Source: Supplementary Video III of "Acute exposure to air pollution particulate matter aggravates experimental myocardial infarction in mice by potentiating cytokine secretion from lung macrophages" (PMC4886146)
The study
The authors give mice a surrogate of air pollution particulate matter (Residual Oil Fly Ash, ROFA) by intranasal instillation, and study inflammation and experimental myocardial infarction.

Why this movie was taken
It belongs to a set of three intravital microscopy movies of mesenteric venules in C57BL/6J mice given saline, ROFA (1 mg/kg intranasally) or murine TNF-α (200 ng intraperitoneally, a reference treatment). From the file order this is probably the TNF-α mouse, but neither the caption nor the frames say so. About 3 h after treatment, mice were anaesthetised, leukocytes were labelled by retro-orbital injection of rhodamine (bright in this greyscale image), and a loop of ileum was exteriorised. Single panel, 50 frames, 350 by 240 pixels; no clock or scale bar, frame interval and scale not stated. The authors count cells moving slower than erythrocytes as rolling, and cells stationary for at least 30 s as adherent.

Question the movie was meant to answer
How do labelled leukocytes behave in the venule under this treatment, in number, movement and contact with the vessel wall?

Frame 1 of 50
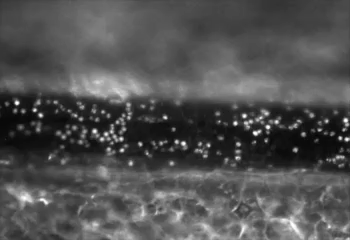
The vessel is a mesenteric venule, a thin endothelial tube draining blood from the gut wall and running through tissue whose polygonal, bright-edged compartments are probably fat cells. Rhodamine picks out the nucleated leukocytes, while the far more numerous erythrocytes stay unlabelled, so flowing blood makes a dark lumen.

In other work, resting venules hold few wall-bound leukocytes. Inflammatory signals such as TNF-α make endothelium display P- and E-selectin, whose brief bonds let leukocytes roll; chemokines then activate leukocyte integrins, which grip ICAM-1 and stop the cell. The movie tests how far the venule has moved along this sequence about 3 h after treatment, probably with TNF-α.

The venule already carries a heavy leukocyte load: well over a hundred labelled cells, many in loose clusters and short files, with sparse stretches between. Most appear round rather than streaked, which suggests they move slowly and are held at the endothelium. Cells seemingly in mid-lumen may sit on the near or far wall, since this view flattens the tube. The patchiness could reflect uneven adhesion molecules or leukocytes catching on one another. I see no clear leukocyte accumulation in the surrounding tissue. One frame cannot separate rolling from adherent cells; that depends on which ones keep their places.

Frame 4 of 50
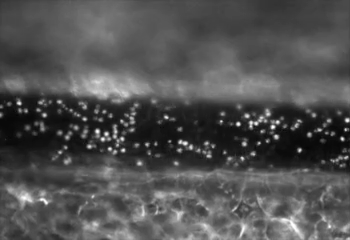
Most of the leukocytes are rolling rather than firmly adherent. Nearly every cell I can follow has moved the same way along the venule, presumably downstream, while the neighbouring tissue stays put, so this is cell movement and not drift of the gut loop. Over these three frame steps many advance about half to one and a half cell diameters, and some barely shift. A few faint, smeared cells probably travel faster, with fewer bonds to the wall.

This slow travel fits selectin bonds forming at each cell's leading edge as shear breaks those behind, though the movie does not show the bonds. Neighbours differ: in a short file of three across the vessel, the middle cell runs well ahead of the other two. Local bond number or shear could explain that, and it argues against those three being stuck together, although larger clusters largely keep their layout. The slowest cells could be nearing arrest, but with an unknown frame interval the 30 s adhesion test cannot be applied.

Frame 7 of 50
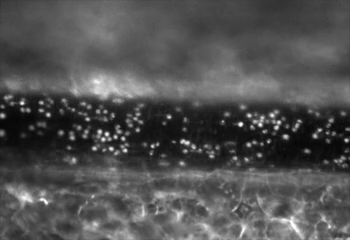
The leukocytes separate further by how strongly the endothelium holds them. Near the downstream end, the uppermost cell of a close-set file of three does not move measurably against the fat tissue, while the cells behind it creep a tenth to a quarter of a diameter. A rounder cell beside them advances nearly two diameters and a lone cell nearby more than one. Both lengthen their steps gradually, the lone cell dimming as it goes, rather than pausing and jumping; selectin bonds thinning out, or rising local shear, would give this smooth quickening. The small lengthening that many cells share in the last step is the gut loop itself shifting downstream, not a flow pulse.

Most of the dense clusters creep along with their layout nearly intact, and faint streaks mark faster cells with little or no wall contact. New leukocytes enter upstream, so supply continues. The still cell is a candidate for integrin-mediated arrest, but very slow rolling is equally possible over so few frames. I see no cell crossing the wall.

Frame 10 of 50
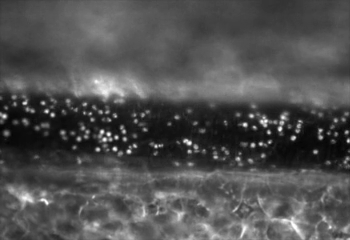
Selectin-type rolling still dominates, and these frames show leukocyte groups forming and reshaping because neighbours roll at different speeds. In a dense cluster in the downstream half, one cell advances about two diameters, with its fastest step in the middle, while the two just ahead move only about half a diameter; it catches up, and the three now line up across the venule. Beside it, trailing cells close in on slower ones. This corrects my picture of clusters creeping with fixed layouts: at least this one is not glued together, and probably reflects uneven traffic.

The near-still trio separates. Its upper cell again keeps its place against the fat tissue, the middle one creeps about a fifth of a diameter and the trailing one about half, so arrest suits the first and slow rolling the others. The forward cell of a nearby pair is equally still as its partner rolls up alongside, a second candidate for integrin-mediated arrest, although this is far too short to prove adhesion. The round cell and the lone cell slow down together, so a local fall in shear is as likely as new bonds in both. The leukocyte load remains high, with no visible emigration.

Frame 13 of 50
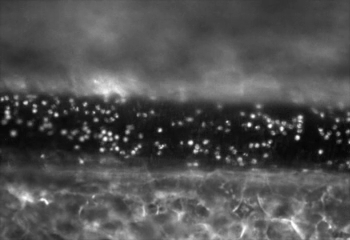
Leukocyte traffic splits more sharply here: a few cells break into fast travel while most keep rolling slowly, advancing under about one cell diameter. In a pair just past mid-vessel, the rear cell smears, passes its almost stationary partner and covers nearly four diameters, ending about three ahead of it. Loss of selectin bonds would produce such a run, and the partner's slow pace at the same moment argues against a vessel-wide flow pulse as the sole cause.

Upstream of the near-still trio, one or two leukocytes surge more than two diameters, then slow sharply on reaching it, so the short file grows longer. An adhesive patch of endothelium, or contact with the slow leukocytes, could capture them; the movie cannot tell which. The trio's upper cell and the forward cell of the nearby pair still do not move, while the round cell beside them advances nearly a diameter. Elsewhere in the downstream half, the front cell of a short file, which had crept about half a diameter since the start, has also come to rest as its followers keep rolling up: the change expected when a slow roller's integrins take hold. I see no leukocyte crossing the wall.

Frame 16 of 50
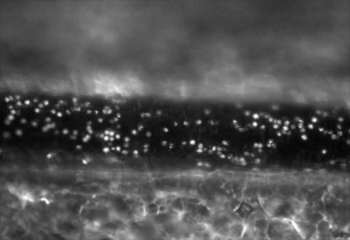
The venule's hold on rolling leukocytes is again reversible. Of those stacked at the near-still trio, two pull out ahead: the uppermost runs almost three diameters and speeds up in its last step, while another moves about two, fast first and then slowing to a creep. The three left behind barely advance, though the round cell beside them rolls more than a diameter. The fast arrivals of my last note therefore joined a brief pile-up, not lasting capture, although I cannot tell exactly which cells left.

Holding and release so close together suggest neighbours differ in bond number or activation; the remaining trio may be integrin-held, but slow rolling is still possible. In the dense lower group nearby, one cell keeps its place within a fraction of a diameter, while smeared cells arrive behind it and become round again, probably as new bonds slow them. Upstream, most leukocytes still creep about half to one diameter. I see none outside the vessel that has clearly emigrated.

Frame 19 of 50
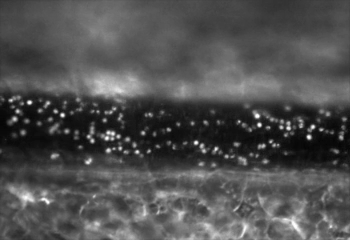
The endothelium keeps slow-rolling leukocytes on reversible bonds, and at least two lose their hold here. Below a pair in the downstream half, one cell creeps along with its neighbours for two steps, then appears to run about four diameters in the last, dim and smeared, while the pair barely advances. The isolated cell further downstream accelerates instead, covering about two diameters and blurring at the end. An abrupt run fits near-complete bond loss; gradual quickening fits a thinning set of bonds. A bright cell near the downstream end dims sharply in the last step without moving on; being swept off partway through the exposure or lifting out of focus would both look like this.

Other cells still resist. In the near-still file the upper cells hold their places while the lowest seems to roll off beyond a diameter, so any arrest is cell by cell. Upstream of it, a trailing leukocyte catches up with a bright cell that has scarcely moved. Most others creep under one diameter, and none visibly emigrates.

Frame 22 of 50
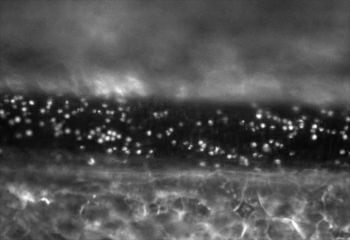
The endothelium is holding one group of leukocytes almost still while traffic gathers behind it. In the tight group of five in the upstream half, the cells keep their layout and shift only a small fraction of a diameter. Meanwhile, a trailing upright file breaks up: its lowest cell rolls about one and a half diameters into the group's rear edge, an upper cell moves about one, and two neighbours barely creep. Crowding thus grows by cells catching up, probably because bond strength differs. Integrin-mediated arrest of the five is plausible, as is very slow rolling on a locally selectin-rich patch. Contacts between leukocytes may help, though the breaking file argues against stable clumping.

In the near-still downstream trio, the upper cell again has no measurable travel and those below it creep no more than about a quarter of a diameter, so arrest of that one cell gains support. The bright cell that dimmed near the downstream end is gone. Near the lower wall, another leukocyte dims stepwise while travelling less than a diameter, probably leaving focus; disappearance alone is therefore weak evidence that a cell was swept away. I see no clear emigration.

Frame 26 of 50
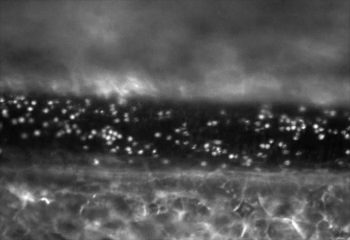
The endothelium holds a leukocyte without measurable travel in the downstream half: the uppermost cell of a small group, the one that came to rest earlier at the front of its file, keeps its place through all four steps while its neighbours move. With the trio's upper cell and the forward cell of the downstream pair, which are equally still, that makes three candidates for integrin-mediated arrest, though 30 s of standing still remains unproven. Just below it, two leukocytes that overlapped come apart: one shifts only slightly, while the dimmer one shoots ahead nearly two diameters, then rolls more slowly. A trailing cell closes the gap behind the slow one, moving about two diameters.

Release can also build up. The top cell of an upright file near the lower wall creeps twice, then takes progressively longer steps, ending stretched and about two diameters further on in the last. This fits progressive bond loss, because its file-mates barely move. Upstream, the tight group still hardly shifts while more cells close in behind. Slow rolling remains the majority behaviour, with a heavy load and no visible emigration.

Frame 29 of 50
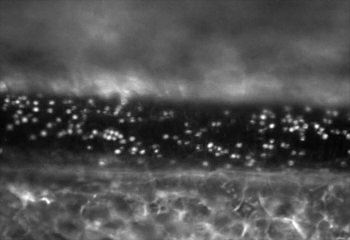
The endothelium now holds a group of leukocytes nearly still while others roll past. In the tight upstream group, now nine or so cells counting late arrivals, most shift about a quarter of a diameter or less, yet one rolls along its lower edge in lengthening steps, advancing some two and a half diameters. Crowding therefore does not by itself trap a passing cell; bonds to the wall probably matter more.

In the downstream half, the arrest candidate in the small group again stays put while the pair beside it advances about half a diameter, which strengthens but does not prove integrin-mediated adhesion. A smeared cell leaves the nearby cluster and covers about four diameters in fairly even steps, as expected with few bonds.

At the upper wall, a slanting file of leukocytes now runs from a blurred notch into the lumen. Its lower cells were already a short column inside the venule, so it probably formed by cells bunching along the wall where it curves out of focus; inflow from a tributary is possible but nothing is seen entering. A bright cell at the lower margin moves downstream about a diameter, so it is probably rolling rather than emigrated.

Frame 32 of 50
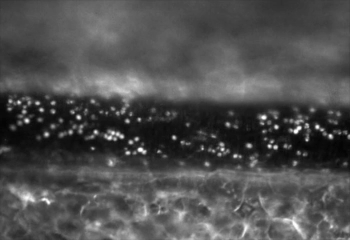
The endothelium goes on gripping a few leukocytes firmly while releasing others. My arrest candidate in the small downstream group again holds its place against the fat tissue, while the pair beneath it advances nearly a diameter. A bright leukocyte nearer the upper wall is almost as still as a dimmer neighbour rolls past beneath it, making it another candidate for integrin-mediated adhesion, though 30 s remains unproven.

At mid-vessel, a bright leukocyte hardly moves, then smears and shifts about one and a half diameters before rounding up again beside slower cells; this fits sudden selectin-bond loss followed by recapture. Many other cells lengthen their final step together, but the gut loop itself shifts slightly downstream then, so I would not read that as bond loss.

Near the lower wall upstream, trailing cells close on a slow leader, while the tight group above barely shifts. The bright marginal leukocyte travels another two diameters, supporting rolling rather than emigration.

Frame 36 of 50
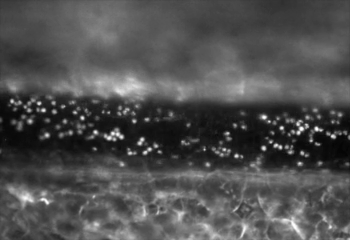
The endothelium is catching fast leukocytes again while keeping a few fixed. In the downstream half, three smeared, dim cells arrive and become rounder. The rearmost of the upper two covers roughly four diameters in steadily shortening steps, nearly catching the one ahead, and all three end as a short file across the venule. Gradual slowing fits selectin bonds accumulating, although slower local flow could also contribute. A round cell beyond them instead creeps, smears through one long step and creeps again, nearly three diameters in all, as expected if bonds fail briefly and then re-form.

The bright leukocyte near the upper wall now creeps about a third of a diameter, as does a lone mid-vessel cell, so very slow rolling explains both better than arrest. The candidate in the small downstream group, by contrast, still has no measurable travel while cells roll past it; integrin-mediated adhesion remains plausible there, but 30 s is unproven. Upstream, the tight group shifts only a fraction of a diameter. The marginal leukocyte rolls another two diameters downstream, again against emigration.

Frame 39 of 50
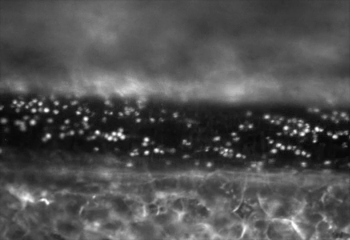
The endothelium is re-capturing fast leukocytes, loosening its hold on others and keeping a few fixed. Near mid-vessel, a smeared cell pulls away from neighbours that barely move, travels about four diameters, then slows in its last step and rounds up. Fresh selectin bonds probably explain this braking. Further downstream, a bright round cell rolls about two diameters in lengthening steps, closing on a file that advances only about half a diameter. Progressive bond loss fits better than a vessel-wide flow pulse.

Within the dense downstream group, a bright leukocyte lying against the long-still forward cell of the old pair moves less than a tenth of a diameter while the file beneath it and the crowd behind it creep forward. The two together, and the still cell of the small group below, are compatible with integrin-mediated adhesion, still without proof of 30 s. The bright cell closer to the upper wall, which I once took for an arrest candidate, creeps about half a diameter, so brightness is no guide to arrest. The tight upstream group scarcely shifts, and I see no clear emigration.

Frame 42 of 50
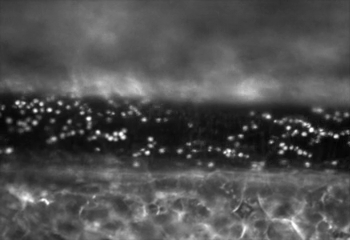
The endothelium keeps catching fast leukocytes next to slow ones, and the dense downstream group closes up into longer files. A faint, smeared cell approaches the bright, creeping leukocyte near the upper wall, then sits rounded just behind it for the last two frames, as expected if new selectin bonds or contact with the slower cell brake it.

Unequal rolling does the rest. Along the group's upper edge, trailing cells advance about half to three-quarters of a diameter while those ahead barely move, closing a gap into one curved file. Upstream of the group, a cell covers about two and a half diameters and gains on a neighbour that covers little more than one.

Holding also proves reversible. The bright leukocyte that had lain almost motionless in the group comes free in the last two steps, slides about one diameter and slips round beneath the fixed cell it was touching, which does not move. Loss of its last bonds fits better than a flow surge. Other bright cells in the group creep a quarter to nearly one diameter, so they are rolling.

The tight upstream group still holds, a new leukocyte rolls in along the lower wall, and none visibly emigrates.

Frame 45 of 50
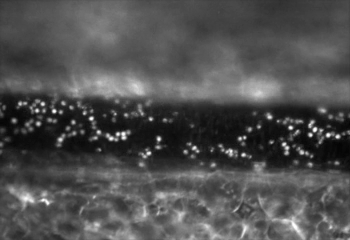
The endothelium briefly lets a few leukocytes run and then slows them, mostly behind cells already held. Just past mid-vessel, a lone cell leaves its place in the first step, probably running about four diameters to join slower neighbours; about five cells then creep together as a new cluster. Near-complete selectin-bond loss followed by new bonds would explain this. A smeared leukocyte likewise rounds up at the rear of the next group in the last step.

Braking can be gradual too: higher in the vessel, a trailing cell covers nearly two diameters in shortening steps while the leader advances less than one, until they nearly touch. The bright cell just released in the dense group runs on almost another diameter in the first step and then slows to a creep behind the next cells.

The closed-up curved file in my last note has already split, its front cells pulling away from the rear, so that was temporary traffic rather than stable clumping. The tight upstream group still barely shifts while cells close in behind. A blurred glow beside the upper wall slides downstream, probably out-of-focus leukocytes in the venule seen through fat tissue, so it is not evidence of emigration.

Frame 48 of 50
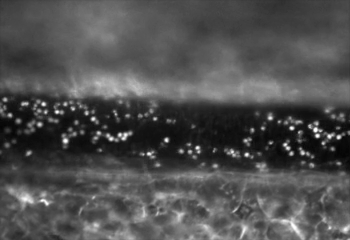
The endothelium is again releasing a leukocyte and braking it behind slower cells. Just past mid-vessel, a cell beneath a bright slow roller runs, smeared, about two and a half diameters in the first step. It then takes two shorter steps and rounds up nearly against the new five-cell cluster, which creeps under one diameter. Its slowing starts well before it gets there, so new selectin bonds probably brake it rather than collision.

In the second step, several cells lengthen their travel together, including the upper-wall file and a cell at the lower margin, but the fat tissue shifts downstream in the same step and the cells do not speed up relative to it. The gut loop moved; blood flow probably did not pulse. A bright leukocyte near the lower wall creeps only about a fifth of a diameter in all, while a neighbour rolls past beneath it. Very slow rolling fits it as well as integrin-mediated arrest, with 30 s unproven.

The tight upstream group still barely shifts, the leukocyte load stays high, and none visibly emigrates.

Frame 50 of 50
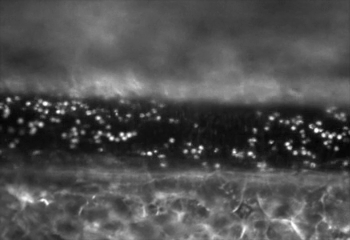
The endothelium ends the movie holding one leukocyte while releasing those next to it. In the upright file upstream of the tight group, the upper-left cell stays level with the fat tissue, while two below it move about half a diameter and then a longer step, roughly one and a half diameters in total. Progressive selectin-bond loss in those two is likely; a vessel-wide pulse would have moved the held cell too. A cell at the lower margin also speeds up, becoming dim and stretched.

The bright leukocyte near the lower wall is nearly still as a neighbour creeps beneath it. The tight upstream group and the five-cell cluster creep under one diameter for the most part.

Overall, this venule shows heavy, mostly slow rolling with reversible capture and no visible emigration. A few cells are held far longer: in the downstream half, the trio's upper cell and the pair's forward cell have kept their places since the first frame, and the front cell of the small group since it came to rest. Integrins probably hold these three. That fits inflamed endothelium, as TNF-α would produce, but neither the treatment nor 30 s adhesion is established here.

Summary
Inflamed venular endothelium is known to slow leukocytes with brief selectin bonds and stop some through integrins; this movie shows only the cell movements. The venule carried a heavy load from frame 1, about 140 to 165 leukocytes resolved in view throughout, with at most a slight fall. Times are frame numbers because the interval is unknown.

Most cells rolled downstream at unequal speeds, typically about a fifth of a cell diameter per frame, so files formed, closed up and split. A trio near the downstream end gained fast arrivals by frame 13, but some had left by frame 16. Fast, smeared cells slowed and rounded up again at frames 36, 39 and 48, probably as bonds re-formed. Shared lengthening of steps (frames 7, 32, 47) came from the gut loop shifting, not from flow.

Three leukocytes in the downstream half were truly held against the tissue: two from frame 1 to 50, and a third that crept about half a diameter, came to rest by about frame 13 and stayed. A bright cell resting against one of them was nearly still until frame 40, then came free by frame 42. The tight upstream group was not arrested: its slowest cells crept about one and a half diameters over the movie, others four to five. I saw no emigration.

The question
Largely answered for number and movement. Leukocytes were numerous throughout, and most rolled slowly, in probable contact with the wall; fast runs show at frames 13 and 19, and slowing after fast travel at frames 36, 39 and 48. Only about three cells, some two per cent, stayed stationary for most or all of the movie. They are strong candidates for adherence, but the 30 s test would need at least 0.6 s per frame. If rolling were near the 7 µm/s reported in LPS-treated mesenteric veins (PMC3919751), the movie would probably last well under 30 s, so this stays open. Wall contact is inferred, since near and far walls overlap in this view.

The other two venules of the set differ sharply: the first file shows only a handful of leukocytes, one of them fixed, and the second a few dozen, mostly rolling. If file order follows saline, ROFA, TNF-α, this heaviest load fits TNF-α, but one vessel each and unconfirmed labels cannot establish the treatment effect.

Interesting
1. The upper mid-vessel stays sparse in frames 26, 39 and 50, although leukocytes enter upstream, and several fast runs occurred around mid-vessel. Endothelium there may be less adhesive, or local shear higher. Low-to-moderate confidence; focus or uneven supply could also explain it. Test by mapping P-/E-selectin and ICAM-1 in live vessels alongside velocity profiles.

2. Held and released cells lie side by side: the bright cell freed at frames 41-42 slid round a neighbour that did not move, and other pairs behave differently at frames 13, 26 and 50. This could reflect leukocyte type, activation state or patchy endothelium. The difference is clear; its cause is not. Test with Ly6G and monocyte labels, tracking successive cells over the same spot, and blocking integrins.

3. Heavy rolling comes with very few held cells and no visible emigration, and one cell passes from creeping to rest in view. Selectin capture may outpace integrin activation at about 3 h. Surgical exteriorisation alone can raise P-selectin and rolling (PMC4396399), but the nearly empty first venule of the set, probably prepared alike, argues that surgery is not enough. Moderate confidence in the pattern, low in the cause. Test with timed saline controls, selectin or integrin blockade, and longer imaging with known intervals.

